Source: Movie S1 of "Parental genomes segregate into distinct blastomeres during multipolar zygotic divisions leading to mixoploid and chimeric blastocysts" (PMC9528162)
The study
The authors produce cow embryos by in vitro maturation and fertilization, watch the zygotes by time-lapse, and take cells apart after the first division to work out which parental genomes each one carries. Other zygotes are filmed with fluorescent chromosome and microtubule markers, but not here.

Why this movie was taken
It shows the kind of time-lapse recording used to score the first division and choose embryos for single-cell analysis. Untreated bovine (Bos taurus) zygotes sit in small wells of a culture dish under a compact inverted microscope (Primo Vision) inside an incubator at 38.5 °C. Images are transmitted light, grey scale, with no fluorescent marker. One picture was taken every 5–10 min. The file appears to join clips of different embryos, one after another; the label at the top (for example "TDC26062019 - E8", later "3640A - E6") changes with the embryo. The caption suggests three examples, but where each clip starts is not stated. No clock or scale bar is visible in the two frames supplied.

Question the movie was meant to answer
How does each zygote divide the first time, and into how many cells?

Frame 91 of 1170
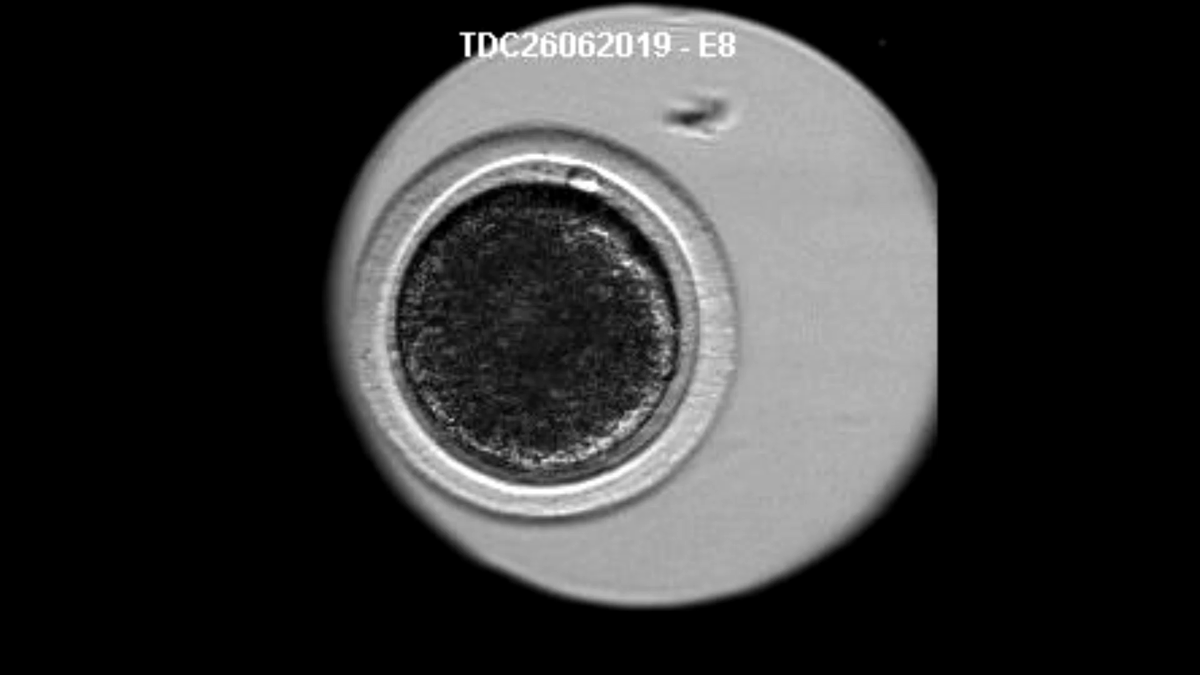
This bovine zygote is still a single, undivided cell, at some point between fertilization and first cleavage. Its outline is smooth and round, with no furrow, inside an intact zona pellucida, the thick glycoprotein shell that will hold the daughter cells together. A narrow perivitelline space separates the two, and the small refractile body lying in it is probably a polar body, the discarded product of oocyte meiosis, although a cytoplasmic fragment would look similar.

The cytoplasm is nearly opaque because cattle eggs are packed with lipid droplets, which scatter transmitted light. Pronuclei therefore cannot be seen, and the frame cannot show whether the zygote is in interphase or already in mitosis, or confirm fertilization.

In cattle, the sperm normally supplies the centrioles that help organise microtubules. The maternal and paternal pronuclei move together, replicate their DNA and break down, and a bipolar spindle then shares both genomes between two blastomeres. If the spindle has extra poles, or the parental genomes are not gathered into one, the zygote can cleave directly into three or more cells, some of which may lack one parent's genome. Here the visible readout is the number of cells at first cleavage; the chromosomes themselves must be assessed by single-cell analysis.

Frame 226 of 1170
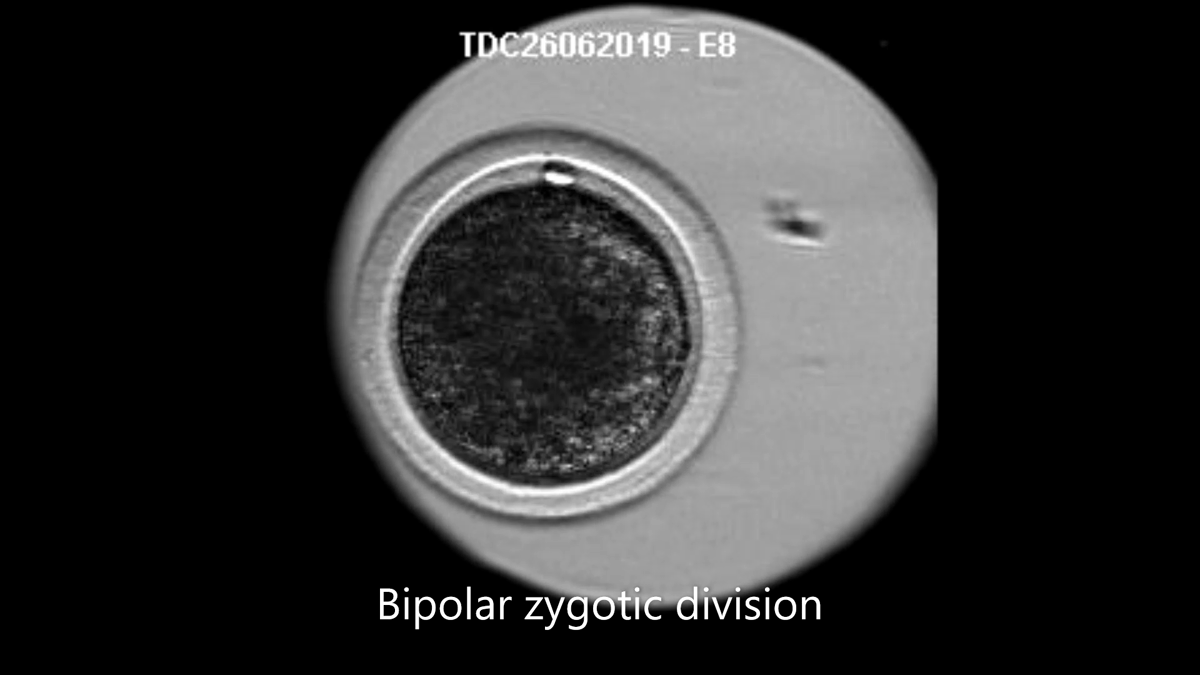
The zygote has not cleaved: its outline stays round and continuous, with no furrow. The authors' caption now classes this embryo as a bipolar division, but that is its outcome, not something visible yet.

The cell interior does reorganise. The paler, granular cytoplasm, at first a thin rim beneath the membrane, spreads inward late in the interval, mostly on one side, leaving an uneven dark core. Lipid droplets and other organelles are probably being moved by microtubules and cortical actin, perhaps as the cell approaches or enters mitosis, although rotation or a focus change could contribute. The spindle and chromosomes remain hidden, so the stage is uncertain.

The cell's profile also widens slightly, narrowing the perivitelline space on that same side, while the probable polar body shifts along the gap. Cortical relaxation could let the cell spread against the zona; slight swelling or a turn of the cell would look similar.

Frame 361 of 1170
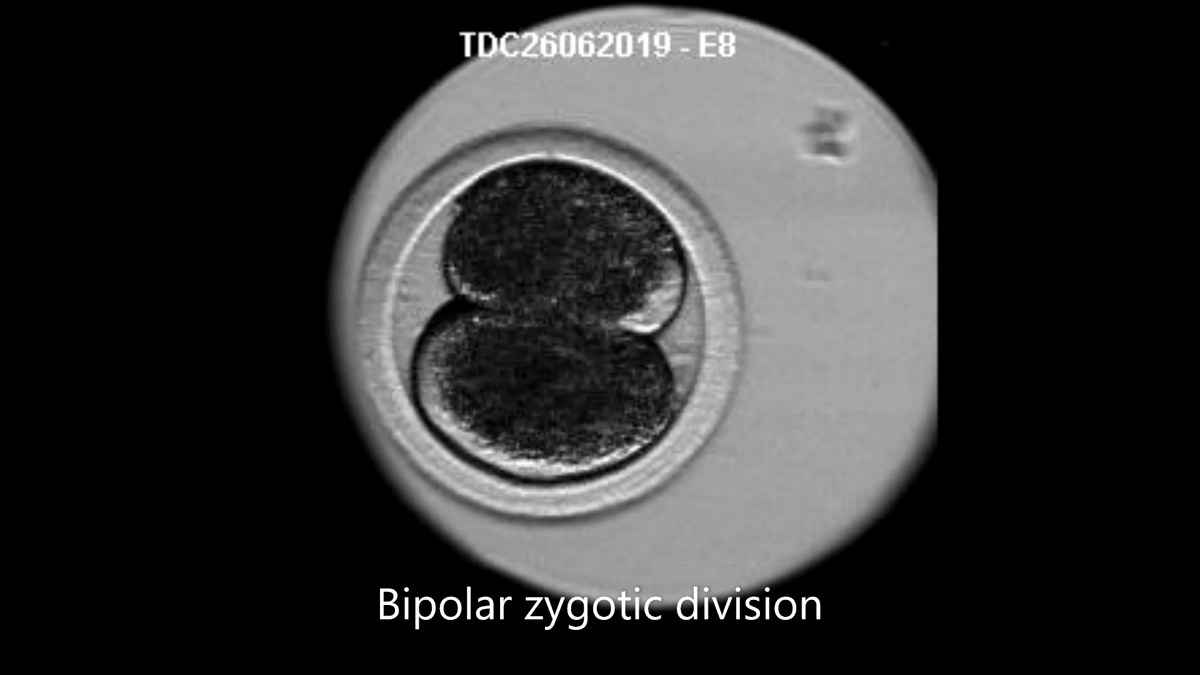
The zygote cleaves directly into two blastomeres of similar size, and no third cell appears. After its long single-cell phase the change is abrupt. The round cell first elongates along one axis with flattened flanks, squeezing the probable polar body against the zona until it is lost from view. Within two more exposures a cleft cuts in, deeper on one side at first, and then indents both sides. With one picture every 5–10 min, that is roughly 15–30 min from round cell to deep cleft. Elongation at right angles to the furrow is what anaphase on a single bipolar spindle would produce. In animal cells generally, that spindle activates RhoA at the equator, and an actomyosin ring pulls the membrane inward between the separating chromosome sets. Two cells do not show that each received both parental genomes, and the opaque cytoplasm hides whether a bridge still joins them.

The blastomeres keep reshaping after cleavage, rounding and narrowing so that perivitelline space opens beside them, probably through cortical tension. Dark, lipid-rich cytoplasm draws away from parts of the cortex, leaving a clear rim in one cell and later a clear pocket beside the cleft in the other. Microtubules may be gathering organelles inward around the new nuclei, which remain unseen.

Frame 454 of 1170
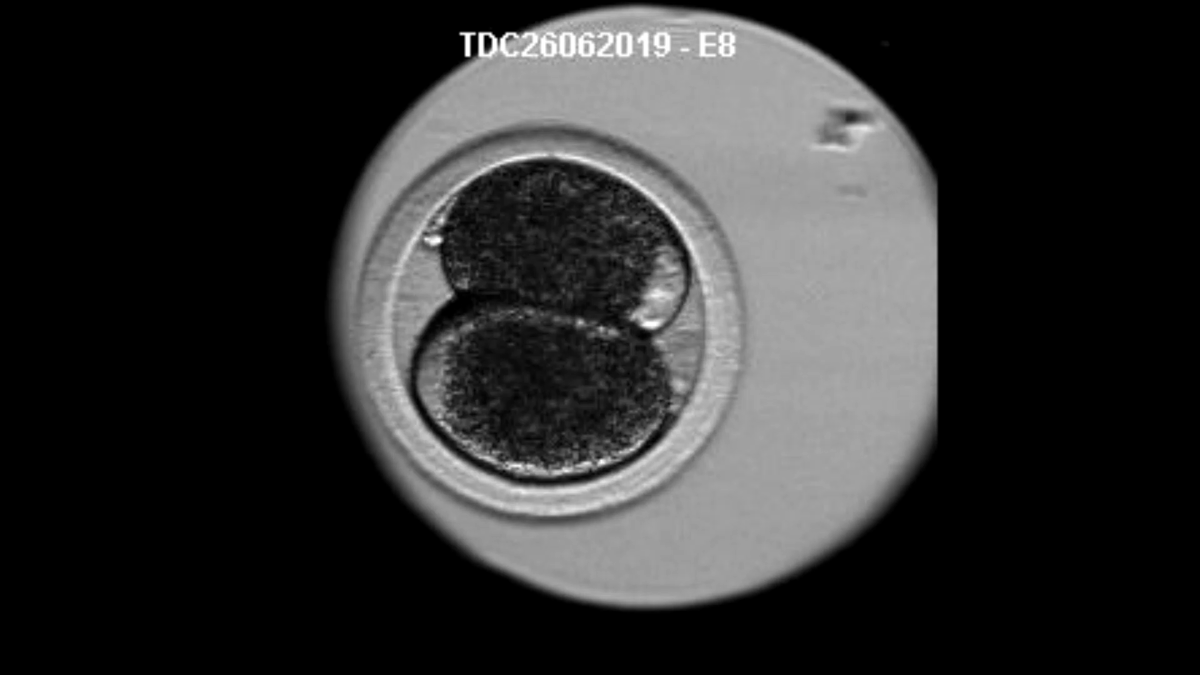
The embryo remains at two cells, and neither blastomere starts to cleave again. This is probably interphase of the second cell cycle, when each cell copies its DNA. In cattle generally, these early cycles run largely on maternal RNA and protein, with major activation of the embryo's own genome around the 8- to 16-cell stage.

The blastomeres settle gradually after cleavage. Their boundary sharpens into a continuous line as a pale, granular rim appears along the contact side of one cell, so its lipid-rich core is now ringed almost completely. Organelles are probably still being drawn inward around the hidden nucleus, although a slight tilt of the contact could also expose this border. The sister's clear pocket grows a little at first and then holds its size, leaving its organelles unevenly distributed; a bleb or fragment overlying the cell would look similar.

Small refractile bodies become clearer in the perivitelline space beside that sister. They could be polar-body material or cytoplasmic fragments, but they are far too small to count as a third blastomere.

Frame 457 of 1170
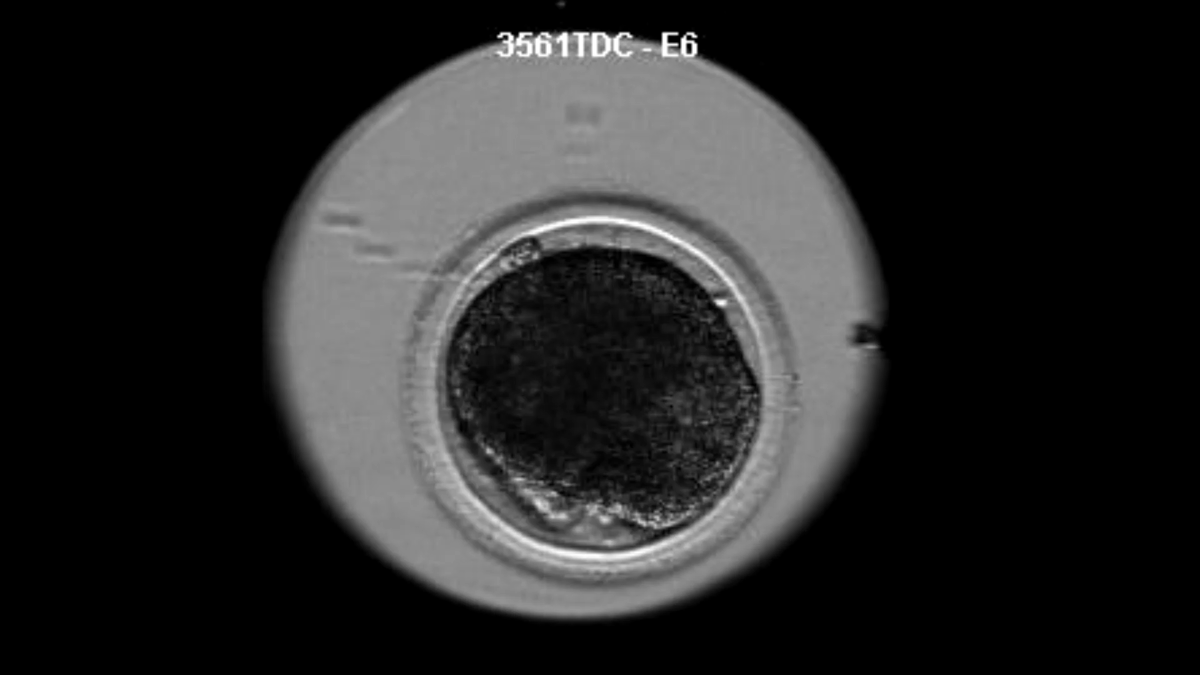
The recording now passes to a different embryo, named by the new label, so the return to one cell is not a reversal of cleavage. The first embryo's record ended at two blastomeres. This second zygote appears to be one undivided cell, with no furrow crossing it. Only one exposure of it has been shown so far, so its stillness says nothing about its dynamics.

The cell is clearly not round. A dark, lipid-rich mass fills most of it, while a pale, notched region lies along one edge, and another flank is flattened between the cell body and a corner close to the zona. Uneven cortical tension, or an attachment to the zona at that corner, could hold this shape. The pale region may be organelle-poor cortical cytoplasm, but fragments or polar-body material in the perivitelline space could look similar. The notch is shallow and one-sided, so it is not evidence of a cleavage furrow. A small, flattened granular body between the cell and the zona, away from the notch, is probably a polar body.

Pronuclei and spindle are again hidden by lipid, so neither the cell-cycle stage nor the coming division pattern can be judged.

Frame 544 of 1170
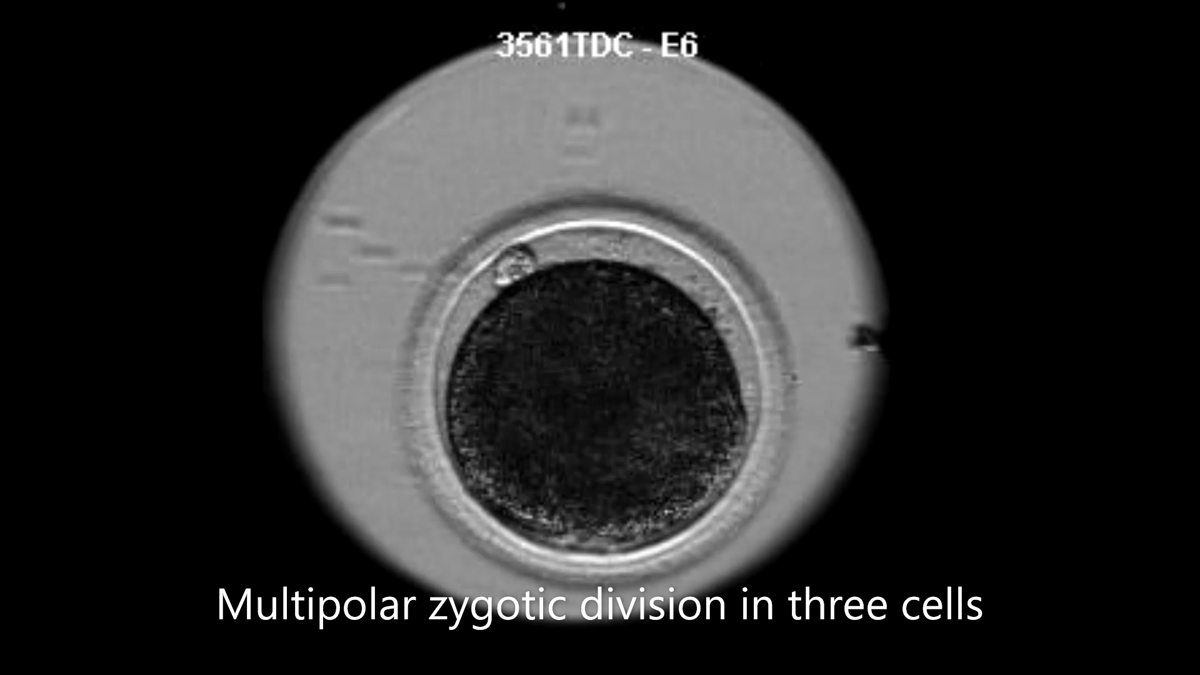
The zygote rounds up but does not divide. Early in the interval, its flattened, notched side fills out as dark, granular cytoplasm spreads into the pale region. The cell then holds a nearly spherical outline with only a slight corner near the zona. That quick recovery supports the earlier view that the notch was not a furrow, and favours organelle-poor cytoplasm or a bleb being reabsorbed over lasting fragments, although a turn of the cell could hide either.

Actomyosin tension in the cortex probably restores the sphere, perhaps as the cell recovers from the stripping of its cumulus cells and transfer to the well. As the cell draws away from the zona on the polar-body side, the perivitelline space widens and the probable polar body, no longer squeezed, becomes rounder.

The authors class this embryo as a multipolar division into three cells, but nothing yet distinguishes it from the bipolar example: any extra spindle poles or separate parental genomes would be hidden by lipid.

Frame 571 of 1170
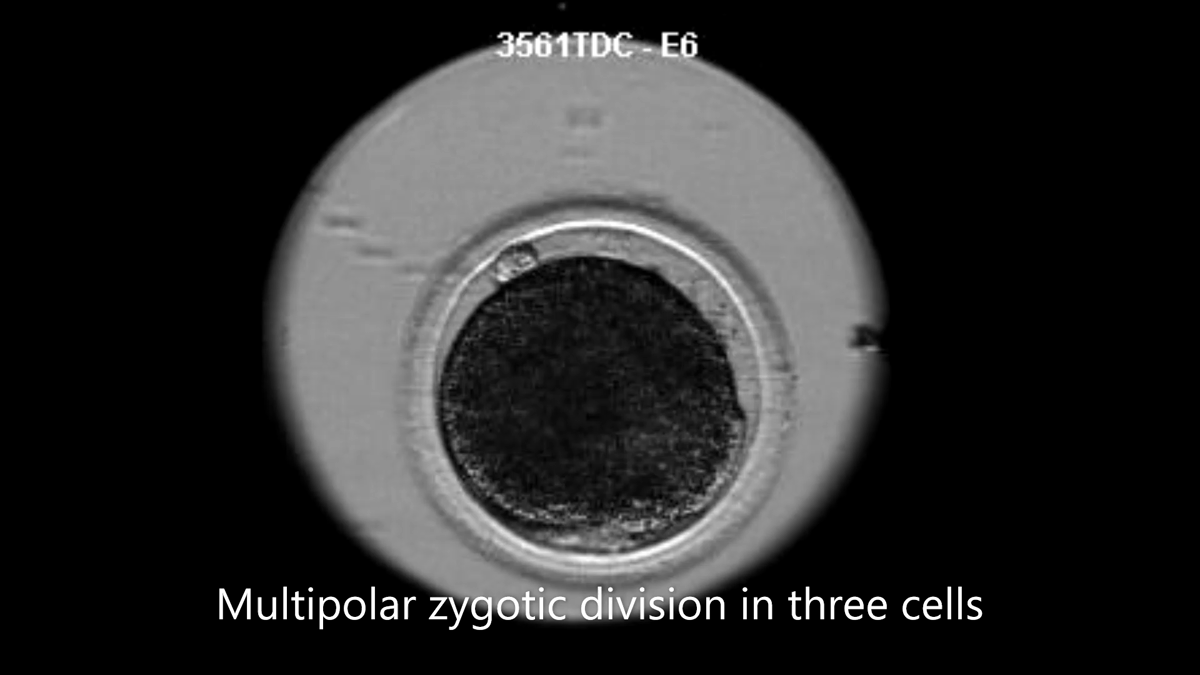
The zygote is still one cell, but its cortex is no longer evenly rounded. The flank facing the widest perivitelline space flattens gradually, and by the end it runs between a faint shoulder and a sharper corner, while the opposite side moves slightly closer to the zona. Local differences in actomyosin tension, or a small patch where the membrane is tethered to the zona, could hold that corner while the cortex beside it pulls inward. A slow turn of the cell would look similar. Nothing cuts inward across the cell, so this is not yet a cleavage furrow, and it cannot be read as a sign of extra spindle poles.

The probable polar body becomes a little flatter as the cell edge presses up beneath it, which fits a passive response to the cell's shift. The lipid-rich interior shows no lasting reorganisation, so whether mitosis has begun remains unknown.

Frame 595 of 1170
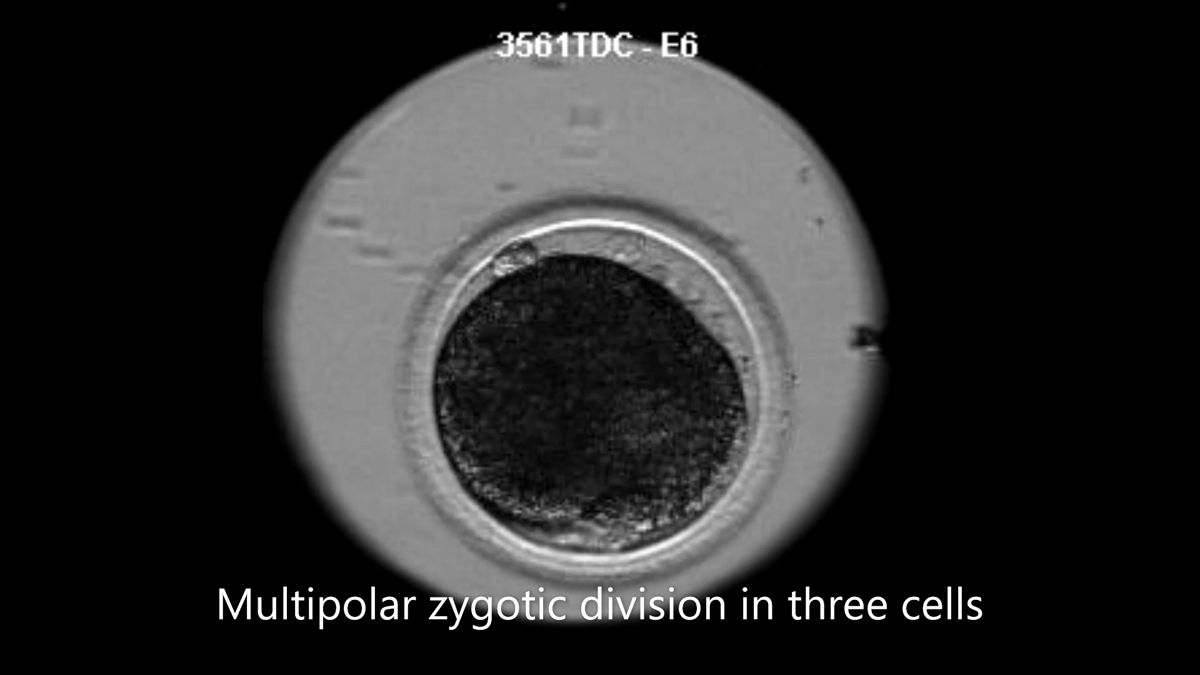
The zygote is still one cell, but its cortex is deforming more strongly on one flank. The flattening beside the wide perivitelline space spreads steadily toward the polar-body side until the flank is almost straight, while the cell below it bulges toward the zona. Cytoplasm is probably being displaced as local actomyosin tension draws in this flank. The sharp corner persists through most of the interval and then rounds off, so if the membrane was tethered to the zona there, that hold has probably slipped or released.

A growing flat face could precede a furrow, since cleavage in large eggs can begin on one side. However, no cleft enters the cell, and interphase cortical contraction or a slow turn would also fit. Granular material becomes clearer in the widened space, perhaps small fragments or debris exposed as the cell withdraws. Lipid still hides the spindle, so nothing yet reveals the coming three-way division.

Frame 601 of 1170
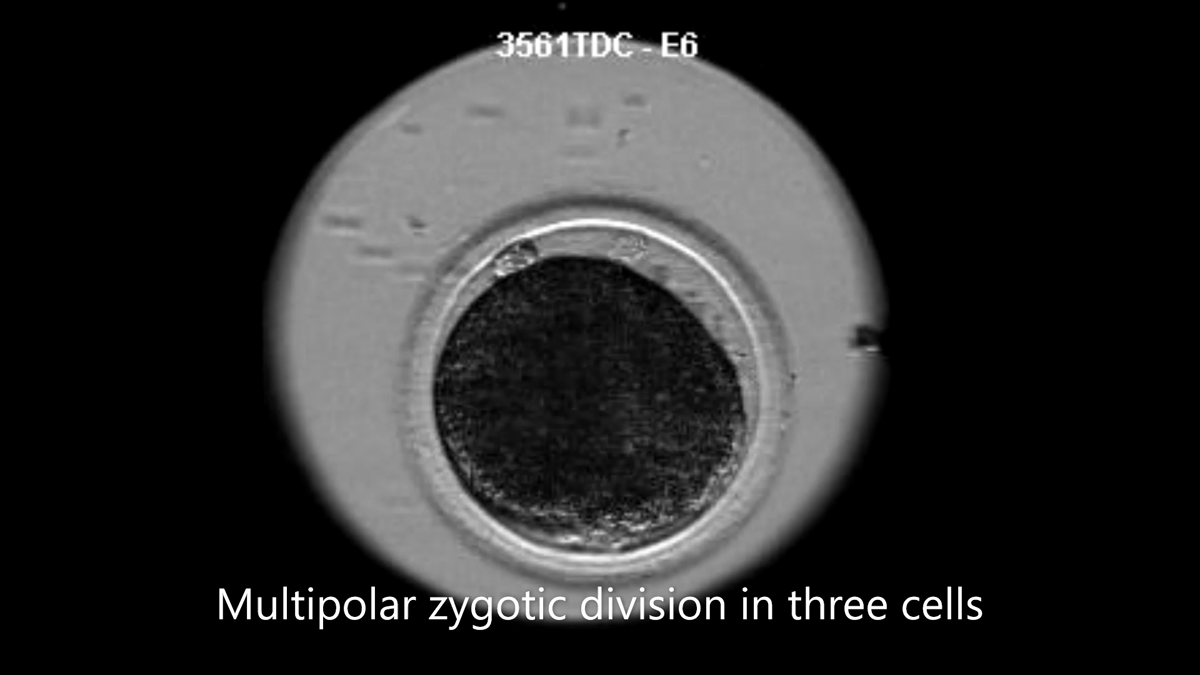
The zygote remains one cell, and its flattened flank does not deepen into a furrow. Instead, over only two new exposures, the bulge beyond it eases and the flank bows out slightly, giving an oblique face between a shoulder and a renewed corner near the zona. This weakens the idea that the flat face was the start of cleavage. Fluctuating actomyosin tension in the cortex would explain it better, though a small turn of the cell could look similar. Strong movement of the egg membrane before the first division is known in cattle as membrane ruffling and goes with poorer development (PMC10036495); this gentle flattening may be a mild form of it, but that is a guess.

The corner's return also weakens my earlier suggestion that a tether to the zona had released: any attachment may have persisted, or the corner may simply mark where two differently tensed patches of cortex meet.

The illumination steps up between exposures, so the more even look of the pale rim opposite this flank is not secure evidence of organelle movement. The probable polar body stays in place, and lipid still hides any spindle.

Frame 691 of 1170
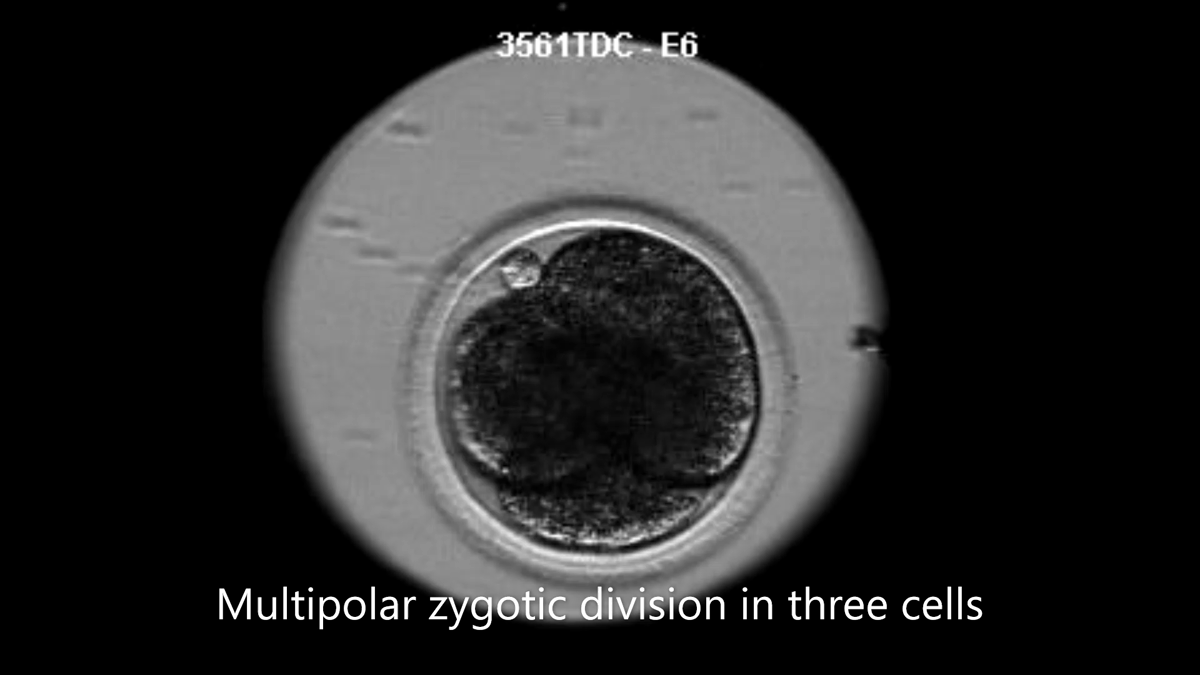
The zygote cleaves directly into three parts, matching the authors' three-cell class. The flattened flank first fills out and the corner disappears within a few exposures, leaving a smooth, slightly oval cell that holds this shape for about 20 exposures, perhaps 2–3 h, before any furrow. Cortical tension has probably evened out, but the cell was just as smooth and rounder earlier, so this is weak evidence of mitotic rounding.

Pale, organelle-poor cytoplasm then collects beneath one stretch of cortex away from the polar body, and a notch cuts in beside it, the first convincing furrow. It deepens alone, then a second cleft opens beside the polar body, so for one exposure the outline has two lobes. In the next picture a third cleft completes three large lobes, about 15–30 min after the first notch. A short crease also marks one lobe for a single exposure and is then gone.

No stable two-cell stage intervenes, and two complete divisions are unlikely at this speed. Staggered furrows fit a spindle with three poles, each zone between neighbouring poles directing RhoA and an actomyosin ring to the cortex. They also fit two separate spindles: in cattle the parental genomes can build their own, sometimes far apart (PMC8563290). The spindle and genomes stay hidden, and the dark centre conceals whether the furrows have closed.

One lobe expands into the formerly wide perivitelline space, while the probable polar body lies in a cleft, far too small to be a blastomere.

